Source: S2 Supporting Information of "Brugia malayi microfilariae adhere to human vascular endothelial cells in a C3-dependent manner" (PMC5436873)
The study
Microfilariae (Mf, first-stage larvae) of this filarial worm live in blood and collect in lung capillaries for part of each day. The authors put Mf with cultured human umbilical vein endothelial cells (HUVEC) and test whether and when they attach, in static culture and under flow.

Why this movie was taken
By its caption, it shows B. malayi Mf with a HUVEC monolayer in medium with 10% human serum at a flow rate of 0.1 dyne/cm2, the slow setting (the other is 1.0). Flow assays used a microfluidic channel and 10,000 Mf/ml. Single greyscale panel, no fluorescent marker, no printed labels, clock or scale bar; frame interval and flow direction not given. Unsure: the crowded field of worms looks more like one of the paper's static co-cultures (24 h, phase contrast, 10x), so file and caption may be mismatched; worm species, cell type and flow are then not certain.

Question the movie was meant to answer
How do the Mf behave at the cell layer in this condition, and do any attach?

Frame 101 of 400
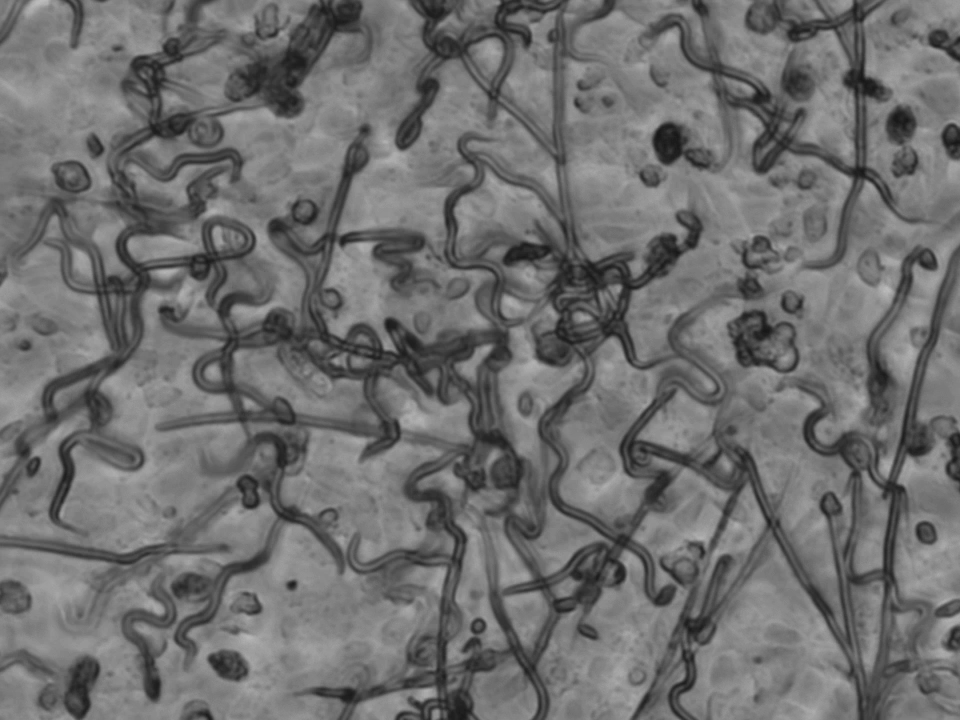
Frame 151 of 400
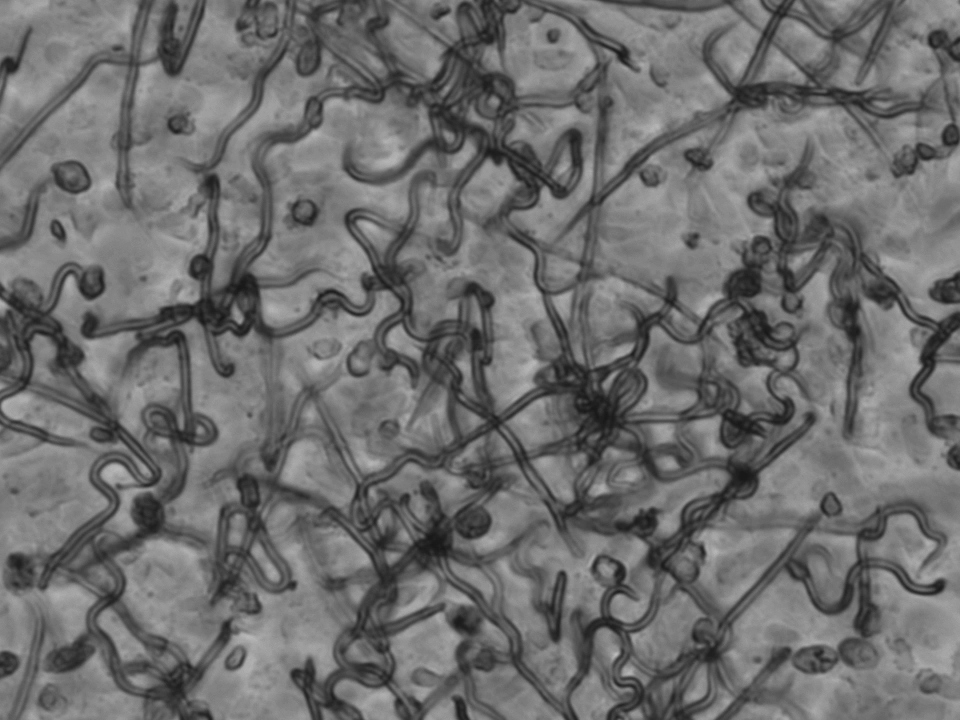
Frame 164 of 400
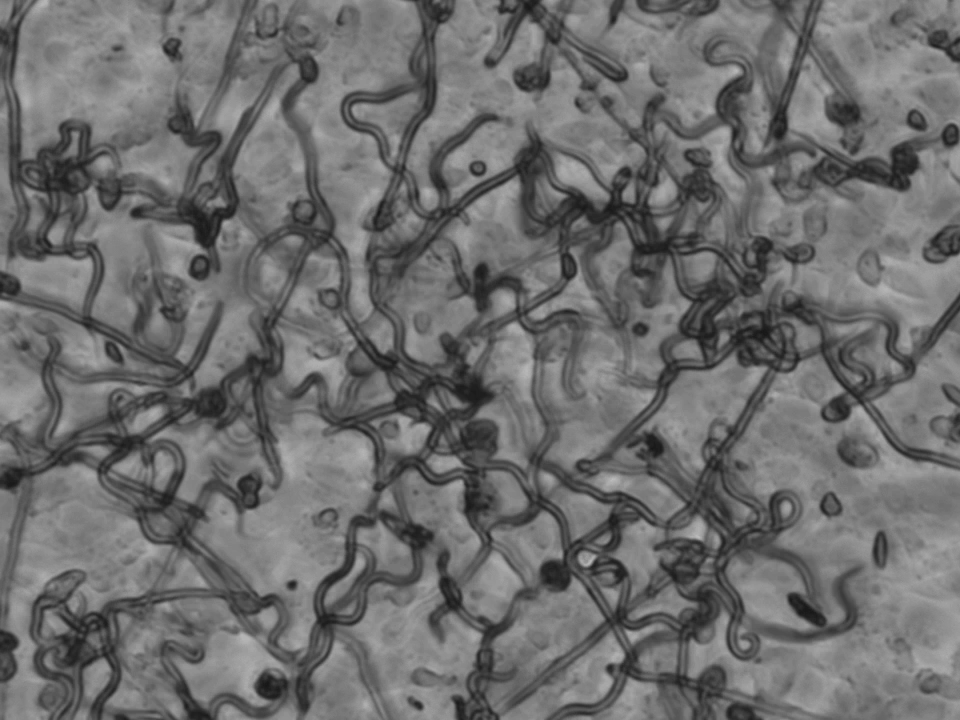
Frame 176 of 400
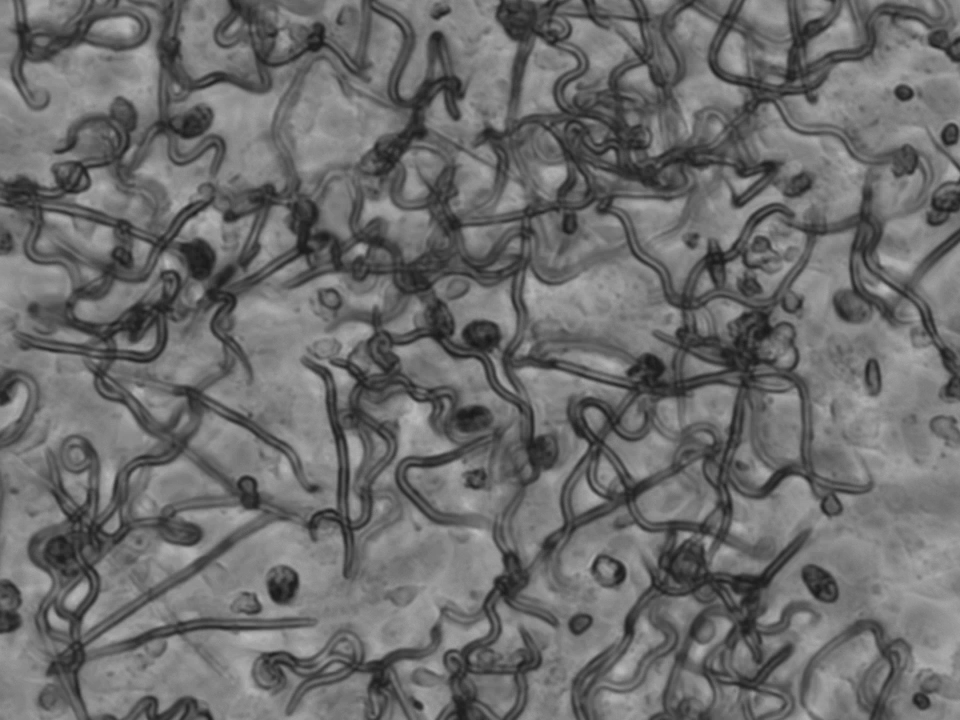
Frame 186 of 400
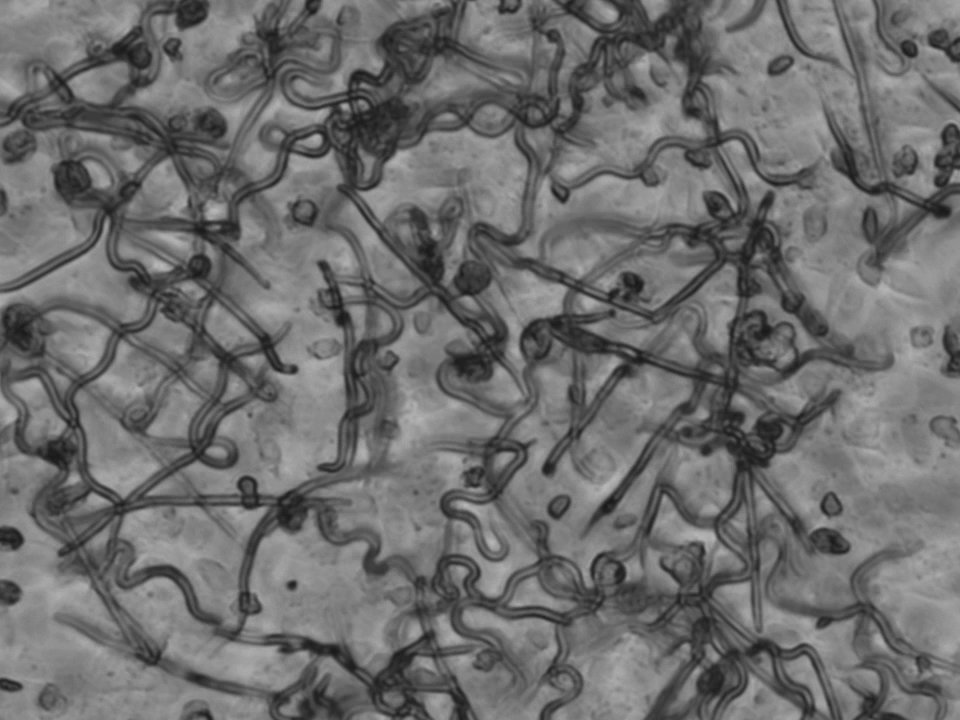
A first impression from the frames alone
A larva keeps one tapered end at a fixed spot for about twenty frames while its body swings downstream. Seen: the upstream end stays at one spot while the rest of the body folds, swings and meets passing worms, and neighbours are carried about a third of the field's height. Known: this is the geometry expected of an end tether under drag. Inference: one end may be adhesive or may grip the layer, so attachment could be polar rather than along the whole sheath. A snag on debris is not excluded, and a passing tangle covered the site when the hold ended.

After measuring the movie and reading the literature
One larva briefly anchored in slow flow
In a movie presented as showing that young filarial worms do not stick to vessel-lining cells in slow flow, one worm's end stayed at one spot for about twenty frames while others drifted past, but nearby worms may have helped to hold it there.

What decides the cause cannot be tested here: there is no cell-free channel, no immobilised worm and no second low-flow movie. What follows rests on one larva in one movie.

The movie is meant to show microfilariae drifting over endothelial cells in slow flow without sticking. It is not a static culture: worms move up the frame at about 10 pixels per frame throughout, over a cell layer that stays still. The high-flow movies mostly run at 60-75 pixels per frame, so the slow caption is plausible if frame intervals are alike.

One larva stops. It arrives from below, and from about frame 124 to 144 its upstream end stays at one spot left of the dumbbell-shaped cell. Tracking puts the end within two pixels in 12 of 20 frames; in the other eight the fit fails, mostly where worms cross, although the tip is visible in several of them. Local flow would have carried it about 216 pixels, 30% of the frame height. The body is bent double with the bend downstream, one limb opens sideways, and the worm is drawn out when a tangle arrives. The observation stands, though the 'swing' is mostly a hairpin opening.

Why it stops I cannot tell. A tether at one end fits the geometry and the paper's own account: attachment by one or both ends, ends buried in or under endothelial cells, C3 at the tips. In S3 two worms keep their place for all 30 decoded frames while others pass. The median image shows no debris at the spot. But when I searched directly for a strand, contrast-stretched frames showed a faint, out-of-focus worm or strand overlapping the hairpin and reaching upstream beyond the held tip, drifting at about 5 pixels per frame. Entanglement with neighbours is therefore about as likely as adhesion, and lodging against the layer is also open: another worm lingers beside a large cell clump.

Polar attachment is not new; it is the source paper's finding. What the paper does not mention is a pause in S2, whose text and caption say that worms do not adhere at 0.1 dyne/cm2, with no flow count in the passages read. One brief hold does not overturn a statement about firm adhesion. Of 17 flagged sites inspected, this was the only one with a visible fixed end, but most flagged events were not checked and the scan has many false positives, so no rate follows. Six searches found no other study of microfilariae held on endothelium under flow. The next step is to score dwell times at both shear settings, over HUVEC and bare channels, at lower worm density.

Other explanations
1) Held by or entangled with other worms: about 35%. For: the slow out-of-focus worm or strand overlapping the larva, crossings at most frames, release with a tangle. Against: that strand itself drifts about 5 px/frame while the tip stays within 2 px in clear frames.
2) Mechanical snag on a cell edge, layer defect or unseen strand: about 20-25%. For: another long straight worm lingers beside the large fixed cell clump near (728,344) for about frames 2-32, moving slowly. Against: no debris visible at the held spot in the median image.
3) Slow near-wall drift or swimming against flow: about 5%. Against: no net drift of the end for about 20 frames after arriving with the flow.
4) Frozen or repeated frames, stage drift, or a static movie: under 1%.

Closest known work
Nearest paper opened: PMC5436873 (source). Same: B. malayi Mf attached to HUVEC by an end, in static culture and at high flow. Different: it says none adhere at low flow. Left as new: one transient hold of one worm end in its low-flow movie, cause unknown.
PMC3510151 (opened by keyword passages): HUVEC-Mf co-culture on leukocyte migration; the passages returned show no Mf attachment under flow.
Kwa et al. 1991: not opened, known only through the source (Mf stuck by one end to mouse endothelial cells).
PMC7013535 (not opened, abstract only): catch-bond cell adhesion model with upper and lower critical shear rates; not worms.
Six searches found no other report of microfilariae held on endothelium under flow.

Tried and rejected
Unconstrained tip matching: jumped between worms. Longest-dark-run map: dominated by crowding. Zero-shift scan for a hold rate: found this event unprompted (frames 120-144, then 123-144 after masking), but 2.0% of windows passed against 1.5% in a reverse-shift control, and 302 events before and 140 after masking were mostly not checked; those inspected were often sliding worms, fixed cells or edge effects, so no rate is given. Two further slow straight worms (near x 900, frames 74-102; near x 185, frames 380-398) were looked at without seeing a fixed end. Static-movie mismatch: rejected by steady flow. I first looked at the wrong worm, right of the dumbbell cell; the persistence map moved me to its left. The check for a strand went partly against the tether and lowered its probability from 0.5 to 0.35-0.40.

